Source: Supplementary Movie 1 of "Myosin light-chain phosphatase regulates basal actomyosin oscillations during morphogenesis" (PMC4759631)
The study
The authors use live imaging of the Drosophila ovary, together with mathematical modelling, to ask what the myosin light-chain phosphatase catalytic subunit Flapwing (flw) does in the follicle cells, the epithelial monolayer that surrounds the germline cyst in each egg chamber.

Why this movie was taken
It compares flw mutant and control follicle cells side by side in one live, cultured stage 6 (S6) egg chamber. Focus is on the basal surface of the follicle cells. Green is Sqh-GFP, the tagged myosin-II regulatory light chain, reporting where myosin is and how much. Red is a nuclear mCherry clone marker: cells with red nuclei are controls, and cells without red nuclei are homozygous for the null allele flwFP41. Single panel. The methods give confocal stacks of 11-12 slices (0.42 µm apart), one every 30 s, with maximum projections used for quantification; no clock or scale bar is visible in the frames supplied, and the interval for this file is not stated separately.

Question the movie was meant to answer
How do the level and distribution of basal myosin behave over time in flw mutant follicle cells compared with control cells in the same S6 egg chamber?

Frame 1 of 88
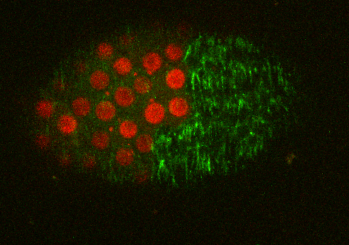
The follicle cells form a monolayer wrapped around the germline cyst, with their basal side facing the basement membrane and lying in our focal plane. There, non-muscle myosin II pulls on actin bundles that run around the chamber's circumference. Contraction depends on phosphorylation of the regulatory light chain, Sqh: kinases such as Rok promote filament assembly and activity, and the phosphatase containing Flw reverses it. In other work, strong pulses of basal myosin help elongate the egg from about stage 9, whereas at stage 6 the epithelium is usually still migrating around the chamber and basal myosin is low. This mosaic asks what happens when the brake is removed, with controls in the same tissue.

The two populations already differ sharply. Control cells, with mCherry nuclei, hold mostly weak, diffuse Sqh-GFP. The neighbouring flw-null cells, filling the other half of the chamber, carry dense, bright streaks across the long axis, so myosin is assembled on circumferentially oriented basal arrays. The change coincides with the clone border, which suggests a cell-autonomous effect and argues against uneven focus. The mutant streaks are patchy, with dark gaps; that could be a snapshot of unsynchronised pulses or a fixed pattern, and one frame cannot distinguish them.

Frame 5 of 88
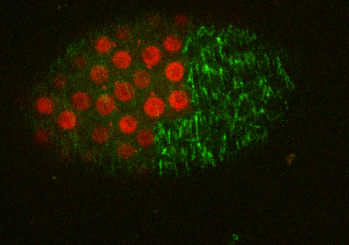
The flw-null cells keep their high basal myosin but remodel it locally, so the patchiness is not simply a fixed pattern. Short Sqh-GFP streaks brighten, fade or rearrange from frame to frame. For instance, a focus at the clone border, beside a control nucleus, strengthens and then weakens, and streaks near the far mutant-covered pole become clearer. Other arrays along the border persist. Filaments are probably still assembling and turning over without Flw, though small focal shifts could add flicker, and no complete whole-cell pulse can be followed yet. Control cells stay weak and diffuse, with no comparable myosin build-up.

Nuclei and mutant streaks also move together across the long axis while their neighbour relations hold. This is the direction expected for collective migration around the chamber, but the chamber's outline shifts the same way, so rolling or drift of the whole chamber could explain much of it. The clone border stays intact.

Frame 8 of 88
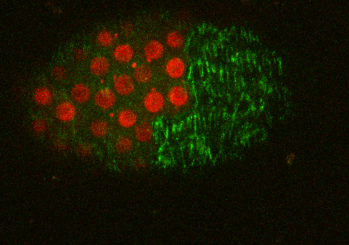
The flw-null cells keep rearranging basal myosin without losing it. Near the clone border, strong Sqh-GFP foci in the upper mutant cells fade, while shorter, more evenly spaced parallel streaks become clear nearby. At the lower border corner, a streak brightens, then spreads into a looser cluster. The timing differs from place to place, so the mutant cells show no shared pulse. Without Flw, Sqh probably stays phosphorylated and favours filament assembly, while remaining turnover and sliding along actin bundles redistribute it; slight changes in depth could contribute. Control myosin remains weak and diffuse.

Control nuclei farther from the clone travel more than those beside it, but their opposite lengthwise shifts on the two flanks fit the whole chamber pivoting. This unequal travel is therefore not good evidence that mutant cells slow migration. Some nuclei dim at the leading flank, consistent with tissue also passing around the curved surface, by migration or rolling.

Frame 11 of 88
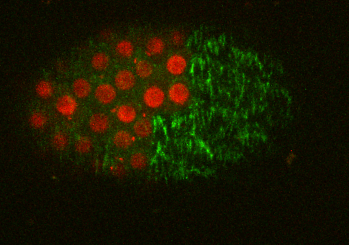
The epithelium is carrying new cells into view around the chamber's curve, and this is now clearer than simple drift. Control nuclei sink out of the focal volume at the leading flank while others brighten at the trailing flank, yet the chamber's outline does not advance with them and, if anything, extends the other way. Collective migration would do this, but rolling of the whole chamber still could. Nuclei far from the clone again move further, with the same opposite lengthwise shifts, so pivoting continues.

The flw-null cells keep high, unsynchronised basal myosin. Near the lower border, scattered Sqh-GFP gathers into an oblique cable that persists, while the neighbouring corner cluster narrows into strands. Filaments are probably coalescing along actin bundles rather than disassembling together.

Controls are not uniformly diffuse: faint, short circumferential streaks appear among those at the trailing flank. They may reflect basal arrays better aligned with focus there, and remain much weaker than the mutant ones.

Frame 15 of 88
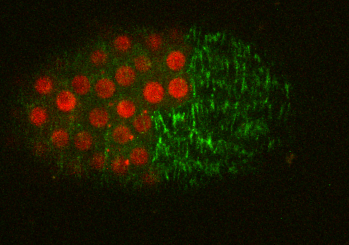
The flw-null cells appear to compact one myosin array while extending another, the best evidence so far of contraction-like remodelling without loss of basal myosin. Near the lower border, the oblique Sqh-GFP cable thickens, then shortens into a compact focus, so its earlier persistence was only temporary. Beside it, broken streaks line up into a long circumferential cable that becomes more fragmented by the end. Motors may be sliding filaments together on some bundles while filaments assemble on others; without a cell outline, I cannot say whether any cell's basal area shrank. Elsewhere, mutant streaks remain parallel and unsynchronised.

Controls hold a few thin, faint circumferential fibres near the trailing flank, one lasting several frames, so they do build basal arrays, just weakly.

Nuclei now travel almost equally near and far from the clone, so the pivoting has largely stopped. Mutant landmarks move alongside them and nuclei still emerge at the trailing flank, consistent with coherent migration, though rolling is not excluded.

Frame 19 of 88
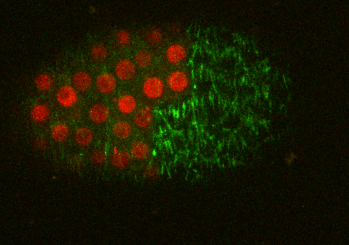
The flw-null cells now take apart the compact myosin focus they had built, showing that contraction-like gathering is reversible even without Flw. The Sqh-GFP focus near the lower border persists at first, thins, and is dispersed by the end, while the long circumferential cable beside it breaks into short pieces. Along the clone border, strands line up into a longer cable and then fragment, leaving one bright spot and a loose cluster, while parallel streaks strengthen in cells nearer the middle of the border. The mutant cells therefore exchange one array for another and keep total basal myosin high. Filament turnover probably continues through residual phosphatase activity or actin disassembly, although mild changes in depth could contribute.

Controls stay weak, with one faint circumferential fibre persisting near the trailing flank.

Nuclei beside the clone now travel further than those at the control-covered pole, reversing the earlier bias, and the mutant-covered end travels at least as far. The chamber's outline shifts the same way, so some drift or tilt of the whole chamber contributes. The clone shows no obvious drag, but the difference between regions is not evidence about migration speed.

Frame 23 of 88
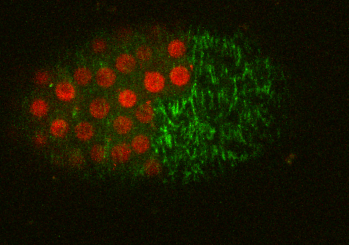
The flw-null cells rebuild a border array soon after it fragmented, so local assembly and disassembly appear to repeat without Flw. From the bright Sqh-GFP spot left at the lower border, a cable extends along the clone edge and thickens, then breaks up as myosin spreads into a cluster of short streaks inside the mutant territory. The spot is gone by the end, while a denser meshwork has appeared in the region beside it. An oblique strand nearby and the long cable at the border corner outlast this change, so neighbouring arrays still run on different schedules. Motors probably keep gathering filaments on some bundles while actin or filament turnover frees them on others, leaving overall basal myosin high.

Controls stay weak, with the trailing-flank fibre faint and a few brief Sqh-GFP spots.

Control nuclei advance by similar amounts throughout, dimming at the leading flank and brightening at the trailing one while the chamber outline barely moves. This again favours tissue passing around the chamber over sideways drift, but does not separate migration from rolling.

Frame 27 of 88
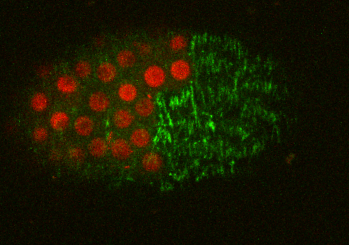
The flw-null cells resolve crowded basal myosin into separate cables, then gather some of it again, so activity shifts between arrays while total myosin stays high. At the lower clone border, the dense Sqh-GFP cluster first brightens and then opens into distinct strands, as neighbouring oblique cables sharpen and persist. Deeper in the clone, the meshwork seen earlier thins, and a compact focus becomes prominent there by the end. This fits motors sorting and gathering filaments along actin bundles, probably with filament turnover, although depth changes could sharpen some strands. The long cable at the border corner persists, so timing is still local.

A control fibre near the trailing flank lengthens faintly, then concentrates into a small bright segment. Control basal myosin is therefore dynamic too, but far weaker and sparser.

Control nuclei advance almost together, and mutant streaks beside the border move with them, showing no obvious drag from the clone. Short Sqh-GFP streaks also appear at the trailing flank below the control nuclei; their genotype is unclear.

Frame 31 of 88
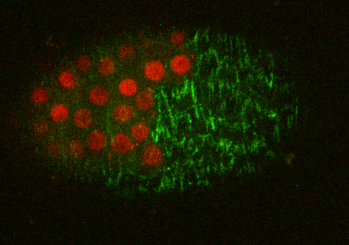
The flw-null cells continue to convert compact myosin foci into cables without a general loss of Sqh-GFP. The focus deeper in the clone draws out into an oblique streak, the upper part of the long cable thickens, and the arch at the lower border persists before one limb becomes denser. Remodelling therefore remains local, as expected if filaments keep sliding and turning over without Flw. In controls, the bright fibre segment spreads back into a long, faint line, so that accumulation was brief.

Control nuclei advance together. The long cable keeps pace, but the deep focus moves about half as far and the border arch hardly at all. In other work, follicle-cell stress fibres travel with the cell by treadmilling while their front adhesions stay fixed on the matrix (PMC8610420); lagging segments would favour migration over rolling, although remodelling could mimic it.

At the trailing flank, the streaks below control nuclei become denser and clone-like. They are probably mutant cells entering view, but their genotype remains unproven. Between them and the border-most control nucleus entering there, a thin lengthwise Sqh-GFP line begins to appear, perhaps along a cell edge.

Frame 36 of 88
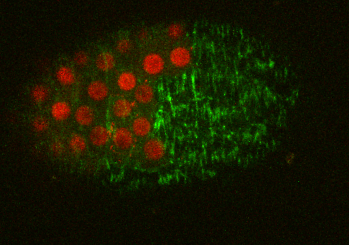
The flw-null cells gather some basal arrays and loosen others, with no shared pulse and no sustained loss of Sqh-GFP. At the lower clone border, the arch keeps its limbs at first, then condenses into a dense focus with strands splaying from it. The oblique cable beside it shortens and develops a bright knot, while the long cable at the border corner persists. Deeper in the clone, the former focus spreads into a looser mesh and the arch near the upper border gives way to short parallel streaks. Motors are probably drawing filaments together on some bundles as others disassemble, although slight defocus could soften the deeper signal.

At the trailing flank, the thin lengthwise Sqh-GFP line becomes more continuous beneath the border-most control nucleus, separating it from the streak-filled cells entering behind. It crosses the circumferential bundles, so it probably follows the control-mutant interface, though no membrane marker shows this. The control fibre strengthens briefly but remains isolated.

Control nuclei near the clone move much further than those at the control pole, and the mutant-covered end of the chamber shifts with them. Pivoting has therefore resumed, in a form that hides migration. The long cable again keeps pace with nearby nuclei, so lag is not general.

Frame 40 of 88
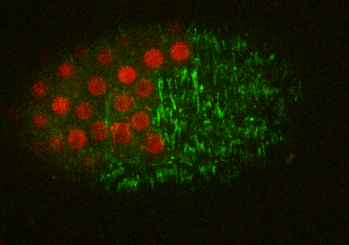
The flw-null cells stretch one compact basal array into cables and then loosen it, again without losing basal myosin overall. At the lower clone border, the dense Sqh-GFP focus first lengthens circumferentially and becomes a long cable beside a sharpened oblique strand. By the end, the cable is weaker and broken, while the oblique strand persists. Deeper in the clone, streaks become shorter and patchier on no common schedule. Filaments are probably redistributing along actin bundles and turning over, though defocus could add to the patchiness.

The thin lengthwise line beneath the border-most control nucleus is clear at first, then fades, so myosin at this interface is also temporary. The control fibre brightens in segments, then fades: a weak rise and fall in myosin on one bundle, not evidence of whole-cell pulsing.

Control nuclei advance by similar amounts again, so the pivoting has eased. At the trailing flank, more dense streaks come into view, and no mCherry nucleus has emerged among them, although one faintly appears nearer the control pole. This strengthens the case that these entering cells are mutant.

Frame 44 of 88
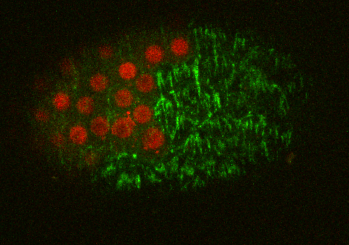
The flw-null cells reorganise patchy basal myosin into longer, more connected strands, a local reversal of the loosening just before. At the lower clone border, scattered Sqh-GFP streaks align and converge into a V, while splayed strands form an arch in the neighbouring region; farther up the border, clustered streaks join into another arch. A thin oblique line also appears deeper in the clone. Motors may be drawing filaments together where actin bundles meet, perhaps near cell edges, but no membrane marker confirms that. Better alignment with focus could sharpen some strands, yet the long corner cable persists throughout, so the changes are not uniform.

In controls, the fibre near the trailing flank breaks into faint beads and largely disappears as another weak one appears closer to the leading flank. Control arrays therefore also turn over, at much lower myosin levels.

Control nuclei keep advancing and dim at the leading flank, and the corner cable keeps pace or moves slightly further, so the clone shows no obvious drag. The streaks at the trailing flank still lack mCherry nuclei.

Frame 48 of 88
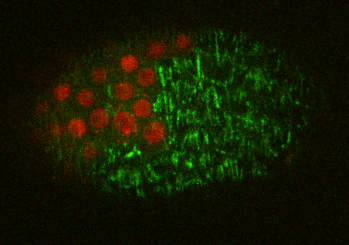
The flw-null cells undo the connected pattern they had just built at the lower clone border, while mutant-like tissue at the trailing flank concentrates its myosin. The V breaks early into beaded, circumferential Sqh-GFP lines, and the arch beside it opens more slowly into roughly parallel streaks, so those links were temporary. Just below the control nuclei, separate spots brighten and draw together into a compact oblique bar. Farther along that flank, scattered clusters resolve into a comb of parallel streaks. Motors are probably gathering filaments on some bundles as others come apart; cells turning into focus could sharpen the comb, but would not readily explain spots merging.

Controls remain weak, with brief faint fibres and one short streak near a nucleus, so they too assemble small arrays.

Control-pole nuclei advance about 1.6 times as far as those beside the clone, while the far mutant-covered end hardly moves, so the whole chamber is pivoting again. Nuclei at the leading flank still dim, consistent with continued passage around the chamber, but this unequal travel should not be read as drag from the clone.

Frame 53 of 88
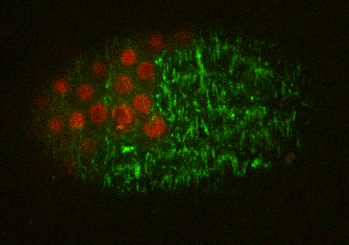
The flw-null tissue takes apart a compact myosin array and builds a similar one in nearly the same place, the clearest sign so far of repeated local assembly. Just below the control nuclei, the oblique Sqh-GFP bar disperses within one frame, its brightest part falling by about 40% while mutant myosin elsewhere keeps its contrast. Faint strands remain, then scattered spots brighten and draw together into a dense bar by the end. Filaments probably disassemble or slide apart and then regather on the same actin scaffold, so loss of Flw does not lock them in place. In other work, Flw restrains both basal myosin levels and the start of its oscillation (PMC5865161); this could be an early, local form, but with one repeat and no cell outline I cannot call it a whole-cell pulse.

Neighbouring arrays follow other schedules. Along the trailing flank, the parallel comb bends into linked arches as a compact cluster brightens beside it. The long border-corner cable joins streaks farther into the clone and stays extended, while an inverted V at the border forms and then loosens.

Controls keep only faint circumferential fibres. Around one control nucleus, mCherry bodies lengthen into threads while the nucleus stays intact; they are probably mobile organelles holding marker protein. Control nuclei advance by similar amounts and dim at the leading flank, so passage around the chamber continues.

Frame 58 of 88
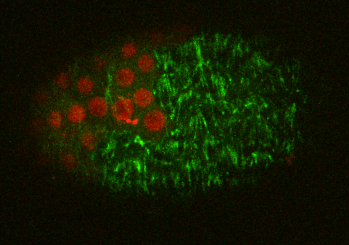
The flw-null tissue takes its rebuilt array apart a second time, so one place has now gone from gathered to dispersed, back to gathered, and to a more open form again. Just below the control nuclei, the Sqh-GFP bar first tightens into a compact focus, then breaks into spots and opens into a beaded arch, one part of which brightens at the end. The two compact states lie roughly five to seven frames apart. This strengthens the case for recurrent local assembly without Flw, though this time the myosin spreads more than it fades, and no cell outline shows whether contraction accompanies it.

Elsewhere, mutant cells loosen their arches along the trailing flank into separate, roughly circumferential streaks, while a dense patch of parallel streaks builds beside the long corner cable. The cable's upper part persists as its lower limb weakens. Motors are probably redistributing filaments among bundles, keeping total basal myosin high.

Controls strengthen one long, thin fibre between nuclei, still far weaker than mutant arrays. Their nuclei advance similarly, with one becoming clearer at the trailing flank.

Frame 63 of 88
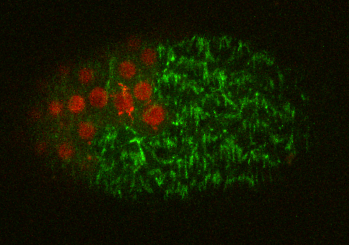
The flw-null cells regather myosin where it had just dispersed, then draw it out in a new shape. Just below the control nuclei, the beaded arch compacts into a short Sqh-GFP knot, opens into a hook, and becomes a branched strand reaching into the clone. Regathering supports recurrent local assembly, though the changing geometry suggests filaments are redistributed among bundles rather than one unit pulsing. The long border-corner cable, persistent until now, breaks into shorter streaks as a bent strand forms deeper in the clone, so even stable arrays turn over without Flw.

Controls retain their faint fibre, which dims and recovers. Around the same control nucleus as before, bright mCherry bodies again become branching threads while the nucleus stays intact. Their repeated changes of shape fit mobile organelles holding marker protein, though an overlying cell is possible; this does not look like division.

Control-pole nuclei move further than border ones, with opposite lengthwise shifts on the two flanks, so pivoting has resumed.

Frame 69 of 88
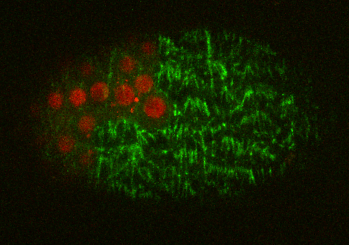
The flw-null cells now concentrate basal myosin into better-defined arrays in some places while loosening it in others. Beside the border-most control nucleus, a broad patch of Sqh-GFP streaks gathers midway through the interval into a compact crest, which persists with darker basal surface around it. Toward the leading flank and deeper in the clone, long circumferential cables sharpen. Just below the control nuclei, the branched strand shrinks into spots and a compact patch, which then grows strands on several sides and becomes a radiating hub. The hub is still present at the end, with a small fan of strands above it. Motors are probably pulling filaments together where bundles meet while others come apart, though better focus could also sharpen the cables.

Controls stay weak; their lone fibre brightens slightly, then fades.

The mCherry threads around one control nucleus retract into a few round bodies while that nucleus stays intact, strengthening the case against division, though the bodies' identity remains open.

Control nuclei advance almost equally, dimming at the leading flank, so pivoting has eased and coherent passage around the chamber continues.

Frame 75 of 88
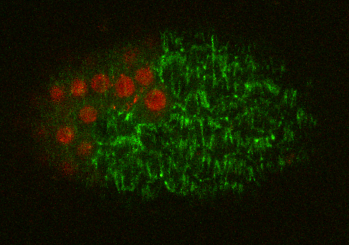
The flw-null cells rebuild the radiating hub as an array of new geometry, so the recurring assembly does not restore one fixed structure. Just below the control nuclei, the hub first loosens into a cloudy mesh and loses most of its radiating strands. Myosin then gathers into a band running mostly lengthwise and joined to a short circumferential limb, while a compact Sqh-GFP knot forms beside it. Lengthwise myosin departs from the circumferential bundles and may follow cell edges, though no membrane marker shows this. At the upper border, clustered streaks open into an arch around a darker basal area. The crest beside the border-most control nucleus loses one side and survives as a dense strand, so its stability was brief.

The lone control fibre fades early, and controls stay weak. Their mCherry bodies collapse toward the nucleus and re-extend as beaded threads, favouring mobile organelles.

Control nuclei advance by similar amounts, dimming at the leading flank as one emerges at the trailing flank near the control pole; passage around the chamber continues.

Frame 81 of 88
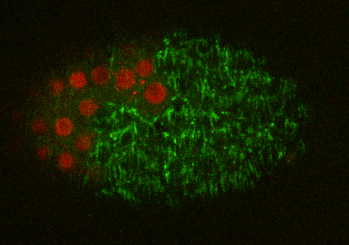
The flw-null cells keep trading lengthwise myosin for other arrangements. Just below the control nuclei, the band first bows into an arch, then links with the nearby knot through a zigzag strand. It straightens into a long lengthwise line, breaks up, and ends as a short oblique bar. A thin Sqh-GFP line also becomes more continuous beneath the border-most control nucleus, curving around that cell's side of the clone border. A similar line lay beneath this nucleus as it entered view, which supports my guess that some non-circumferential myosin follows the mutant-control interface, though membranes remain unlabelled. At the upper border, the arch around the darker basal area dissolves into short circumferential streaks. The dense strand beside the border nucleus shortens into a compact knot, then thins, probably as filaments gather and later redistribute.

Controls stay weak, although one thin circumferential fibre strengthens between nuclei toward the leading flank. Their mCherry bodies round up and elongate again.

Control nuclei advance almost equally; several brighten near the control pole at the trailing side as leading ones dim, so tissue keeps passing around the chamber.

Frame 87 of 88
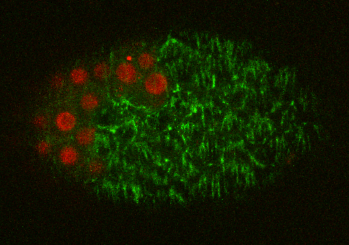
The flw-null cells end as they began, with high basal myosin that is constantly rearranged and shows no shared pulse. The thin Sqh-GFP line around the border-most control cell breaks into pieces, then becomes continuous again as that cell advances. Its return beside the same cell strengthens the idea that some myosin follows the mutant-control interface, perhaps as a cable, though membranes and tension are unmeasured. Just below the control nuclei, strands form an inverted V and then a mostly lengthwise line, while a peaked array sharpens at the upper border. Continued filament redistribution and turnover probably explain these changes; Flw seems needed to restrain basal myosin, not to let it move.

Controls remain weak, their circumferential fibre persisting and faintly lengthening. The mCherry threads fade as one compact body appears and persists; its identity is unresolved.

Control nuclei near the border advance about 1.6 times as far as those at the control pole, and the far mutant-covered end moves further still. A slight tilt of the whole chamber probably explains this gradient, so it cannot be used to judge drag, and migration and rolling remain unseparated.

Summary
Basal non-muscle myosin II in follicle cells reflects a balance: kinases phosphorylate Sqh and promote filament assembly, while phosphatase containing Flw reverses this. In this stage 6 mosaic, flw-null cells hold dense Sqh-GFP arrays, mostly circumferential, from frame 1 to frame 87 (about 43 minutes if the interval is 30 s). Their mean signal above background stays about 1.7–2 times that of controls, without overall decline. Controls stay weak, with only occasional thin fibres.

Mutant arrays are continually remodelled. A cable near the border compacts (frames 11–15) and disperses by 19. Later, one array below the control nuclei gathers, disperses and regathers, with compact states near frames 48, 53–55 and 59–62. Some myosin also runs lengthwise, along the clone border at frames 29–38 and again from about frame 73. Filaments are probably sliding along actin and turning over despite Flw loss.

Meanwhile the epithelium passes around the chamber: control nuclei dim at one flank as cells enter at the other, with bouts of whole-chamber pivoting on top. Mutant-like cells without mCherry nuclei enter from about frame 27, enlarging the visible clone roughly 1.7-fold.

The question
Partly. The movie clearly shows that flw-null cells maintain much higher basal myosin than controls throughout, in patchy, mostly circumferential streaks that stop at the clone border (frames 1, 19, 40, 58 and 87). This supports a cell-autonomous effect. The mutant pattern is dynamic: arrays gather and disperse locally without a shared pulse or lasting loss of myosin (frames 11–19 and 44–63). The best repeat has compact states about five to seven frames apart, roughly 3 minutes at 30 s. In other work Flw restrains both basal myosin level and the start of its oscillation (PMC5865161), so this could be premature oscillation. Control fibres also rise and fade, but remain sparse and weak (frames 36–44).

The movie does not establish whether individual mutant cells pulse regularly or contract. Roughly cell-sized mutant patches followed with the tissue vary by about 8% around their slow trend, at irregular intervals; the same kind of measurement gives about 33%, every 8–11 frames, in a stage 10 control movie of this study. Patches are not true cell outlines, and tissue moves through focus, so period, amplitude and basal area in single cells remain unknown.

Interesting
1. A myosin line runs beneath the border-most control cell as it enters view (frames 29–38), is lost among dense streaks, and curves around the same cell late on, breaking and returning (frames 79–87). It could be a tensile cable where cells with different contractility meet. Moderately sure of the line, unsure of its meaning. Test with a membrane marker, laser cuts, and control-only clone borders.

2. Mutant cells appear to keep pace with controls despite excess myosin. One control nucleus travels about four nuclear diameters between frames 19 and 87, and mutant myosin bands move in parallel with the nuclei, though a few arrays briefly lag (frames 27–31). Perhaps high basal myosin does not stall migration. In other work the epithelium rotates inside a stationary basement membrane (PMC8610420); here, rolling of the whole chamber is not excluded. Coherent movement is fairly certain, its cause is not. Test by labelling the basement membrane and germline, and tracking mutant nuclei.

3. mCherry bodies around one intact control nucleus repeatedly become threads and round up again (from about frame 22, clearest at 50–64), and later one compact body remains (frames 84–87). Smaller bodies dot other control cells from frame 1. They may be mobile organelles holding marker protein, or part of an overlying cell. Low confidence. Test with organelle and membrane markers.

